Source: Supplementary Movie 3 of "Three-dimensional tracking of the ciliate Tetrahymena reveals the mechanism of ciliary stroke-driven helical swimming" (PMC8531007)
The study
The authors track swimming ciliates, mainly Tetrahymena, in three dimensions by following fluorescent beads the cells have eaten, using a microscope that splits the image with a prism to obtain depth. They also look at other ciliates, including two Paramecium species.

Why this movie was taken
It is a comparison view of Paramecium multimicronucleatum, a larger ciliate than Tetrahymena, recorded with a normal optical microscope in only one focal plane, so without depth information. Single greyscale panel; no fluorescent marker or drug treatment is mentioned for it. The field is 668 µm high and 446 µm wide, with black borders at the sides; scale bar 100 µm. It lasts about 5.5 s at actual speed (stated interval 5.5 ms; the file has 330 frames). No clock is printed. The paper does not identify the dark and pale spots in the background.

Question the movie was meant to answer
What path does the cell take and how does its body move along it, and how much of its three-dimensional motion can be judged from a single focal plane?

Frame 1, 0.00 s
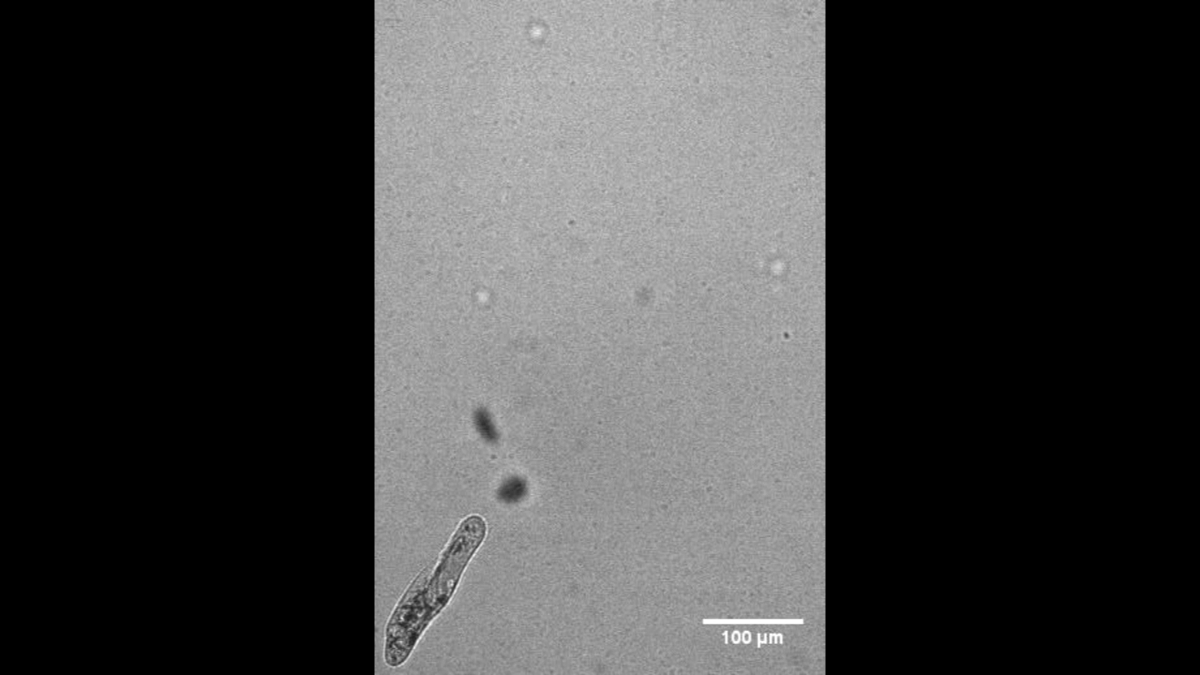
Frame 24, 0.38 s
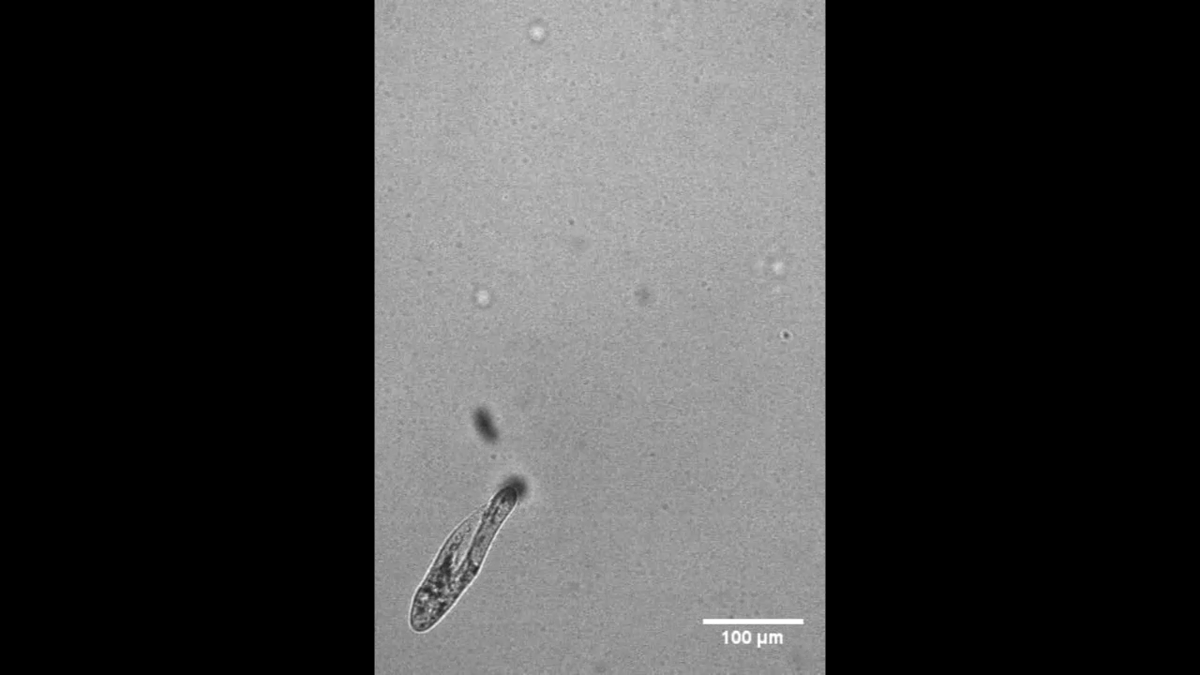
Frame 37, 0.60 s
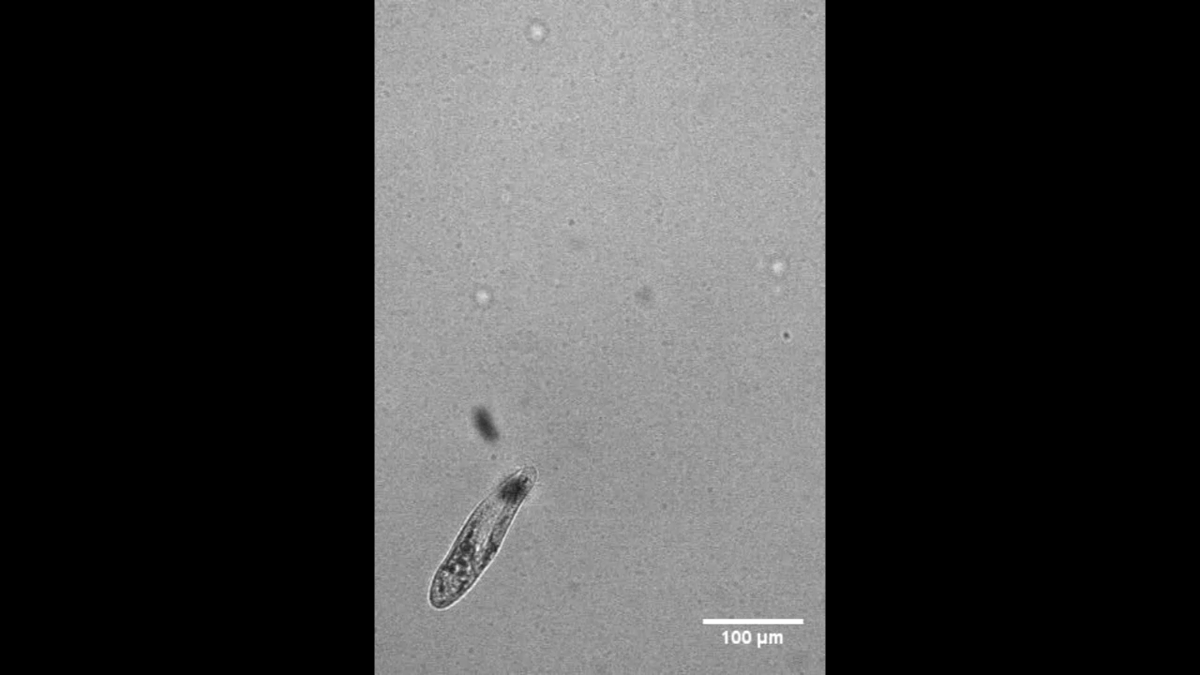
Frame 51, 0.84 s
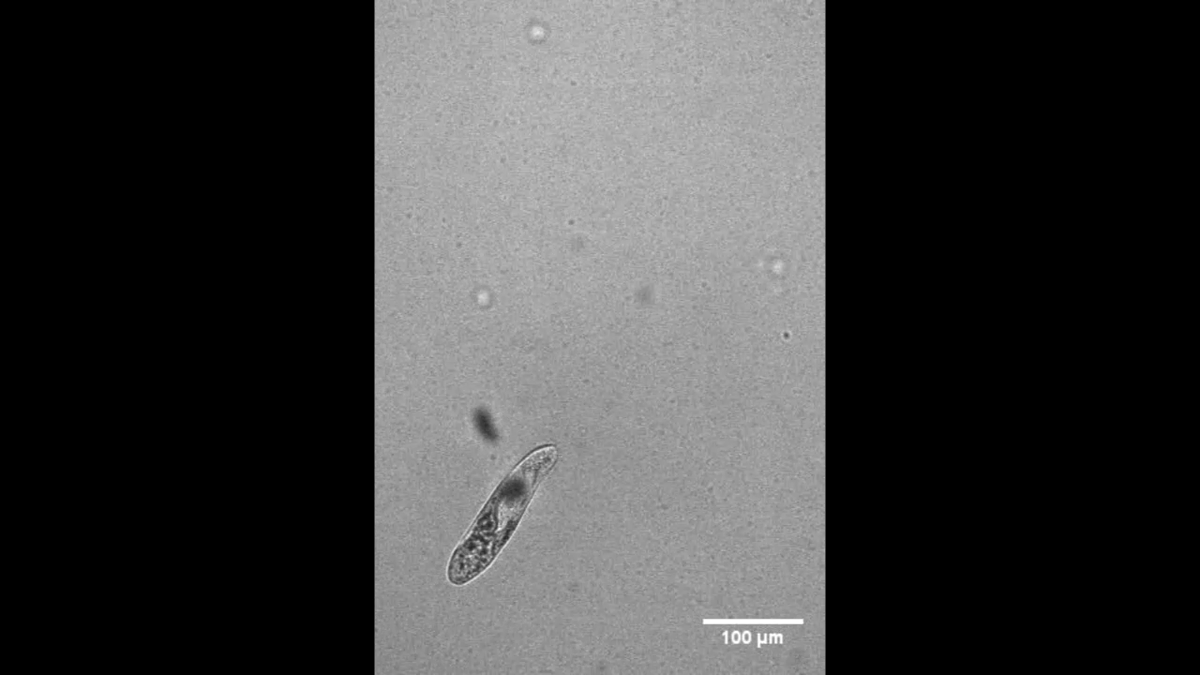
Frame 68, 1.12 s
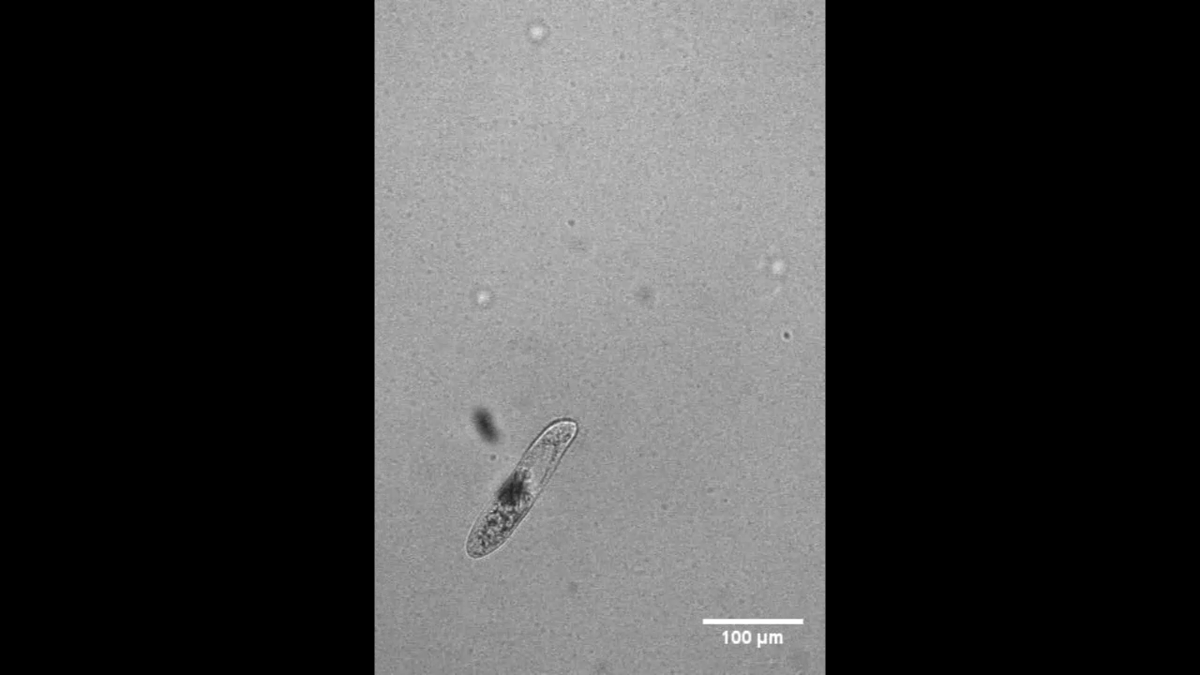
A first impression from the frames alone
Handedness may be recoverable: rim contrast gives the sign of depth, and provisionally a right-handed path if the image is not mirrored. Frames: the rim is bright outside at first, dark outside about 1.5-2.8 s, then bright outside again. Mid-body is farthest toward one side of the mean path near 1.4-1.7 s and the other near 4.2-4.5 s, roughly a quarter cycle from the depth extremes. Established optics (Becke rule): for a body of higher refractive index than water, a bright line outside means that focus lies on the far side of it from the objective, while a bright line inside means the reverse. Inference: the cell starts nearer the objective, goes farther away, and returns. With the lateral sequence, and assuming a view from the objective without mirroring, this gives a right-handed helix. Paramecium is usually described as left-spiralling, so either the image or contrast convention is flipped, or this cell differs. The notes treat handedness as undetermined, but it may depend on just these two sign checks.

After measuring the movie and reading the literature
Edge contrast hints at swimming handedness; image probably mirrored
In one swimming Paramecium the bright or dark edge suggests which way it moves in depth and makes its path look right-handed as displayed, but the one Tetrahymena comparison movie also reads opposite to its published handedness, so the display is probably mirrored and the cell probably swims in the usual left-handed spiral.

Two decisive tests are missing: the camera's mirror parity and the sign of the rim contrast were never calibrated, and neither can be measured from these files. What follows rests on one Paramecium cell and one Tetrahymena cell, about one cycle each.

A cell seen in one focal plane is ambiguous: left- and right-handed helices cast the same shadow. The first reader proposed that the rim supplies the missing depth sign. The rim does reverse, in all four body quadrants, front first (0.7-1.1 s) and rear later (2.1-2.2 s), and returns at 2.8-3.2 s. The body sways right, then left, with a period of about 5.8 s. Averaged over the body, depth trails sway by 28-47 degrees, or 15-26 degrees in a cruder fit. That is not a quarter cycle, and the front alone is almost in phase with the sway. The body axis is clearer: it leans right, and its front dips away 35-50 degrees later. Read without mirroring, the path is right-handed. A lip edge crossing the body in opposite directions in the two phases could agree, but the contrast test that decides which surface carries it is mixed.

The paper offers one control. Movie 1 shows Tetrahymena, right-handed in the authors' 3D tracking. The same reading gives left-handed, although only one depth alternation is resolved. P. multimicronucleatum is left-handed in their 3D example. So 2 of 2 single-plane movies read opposite to the published handedness, as one shared flip would produce. Fig. 1 draws an inverted microscope with one mirror and display axes that imply a view mirrored relative to the objective's. It depicts the prism microscope; the 'normal' one is assumed to match.

The best explanation, at about 0.7, is an ordinary left-spiralling Paramecium in a mirrored image. A reversed contrast sign would give the same biology. A truly right-handed cell (0.1) or a path too flat to judge (0.07) is not excluded.

The biology is already in the source paper, and contrast inversion has been used to find rotation sense in human sperm. What remains is modest: these two movies, described as illusory, carry a depth cue and appear mirrored. A reticle photograph, a focus step through a still cell, and more cells would settle it.

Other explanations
(a) Contrast sign reversed rather than image mirrored, cell left-handed: 0.1. For: also flips both movies. Against: Becke rule is established optics; Fig. 1 implies mirroring. Same biology.
(b) This cell really swims right-handed: 0.1. For: literal reading of the movie. Against: needs opposite parity in Movies 1 and 3, or a Movie 1 cell swimming left-handed (reported by the authors after calcium treatment); the one published 3D example of this species is left-handed.
(c) Nearly flat oblique wiggle, handedness not recoverable from this movie: 0.07. For: lag of 15-47 deg, near zero for the front alone, nearly binary depth signal. Against: lag never changes sign in the mean, and body angle lags by 35-50 deg.
(d) Rim reversal from rolling or shape rather than depth: 0.03. Against: both flanks reverse, front then rear.

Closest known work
PMC10729817 (passages opened), human sperm rotation: nearest for the method. Same: contrast inversion above and below focus gives rotation sense, and the illusion is discussed. Differs: sperm, multi-plane; it argues one plane would be hard. It cites earlier heuristic use of contrast inversion (Lee and Grier 2007, not opened).
PMC8531007 (opened, source): nearest for the biology; handedness already given by 3D tracking.
PMC9946239 (passages opened): forward left spiral, oral groove facing the axis.
PMC12517402 (passages opened): same IX70 microscope; no parity statement in the passages.
PMC4541324 (abstract only).
Left as new: only the application to these two single-plane ciliate movies and the inference that they are mirrored.

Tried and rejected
Outer-band mean for Movie 1 and outermost-lobe integral were swamped by faint haloes; a tighter mask, chosen after seeing those failures, matched the pictures. Interior cross-correlation in Movie 3 gave sub-pixel shifts, too weak to rely on. The oral groove as an anatomical mirror test was dropped: no opened source settled its side. My first kymograph reading, that the focused surface carries the lip edge, gave the opposite roll and hence contradicted the path; the lip contrast test that reversed this is itself mixed, so roll is not counted as independent proof. A front-only depth comparison went against the quarter-cycle claim.

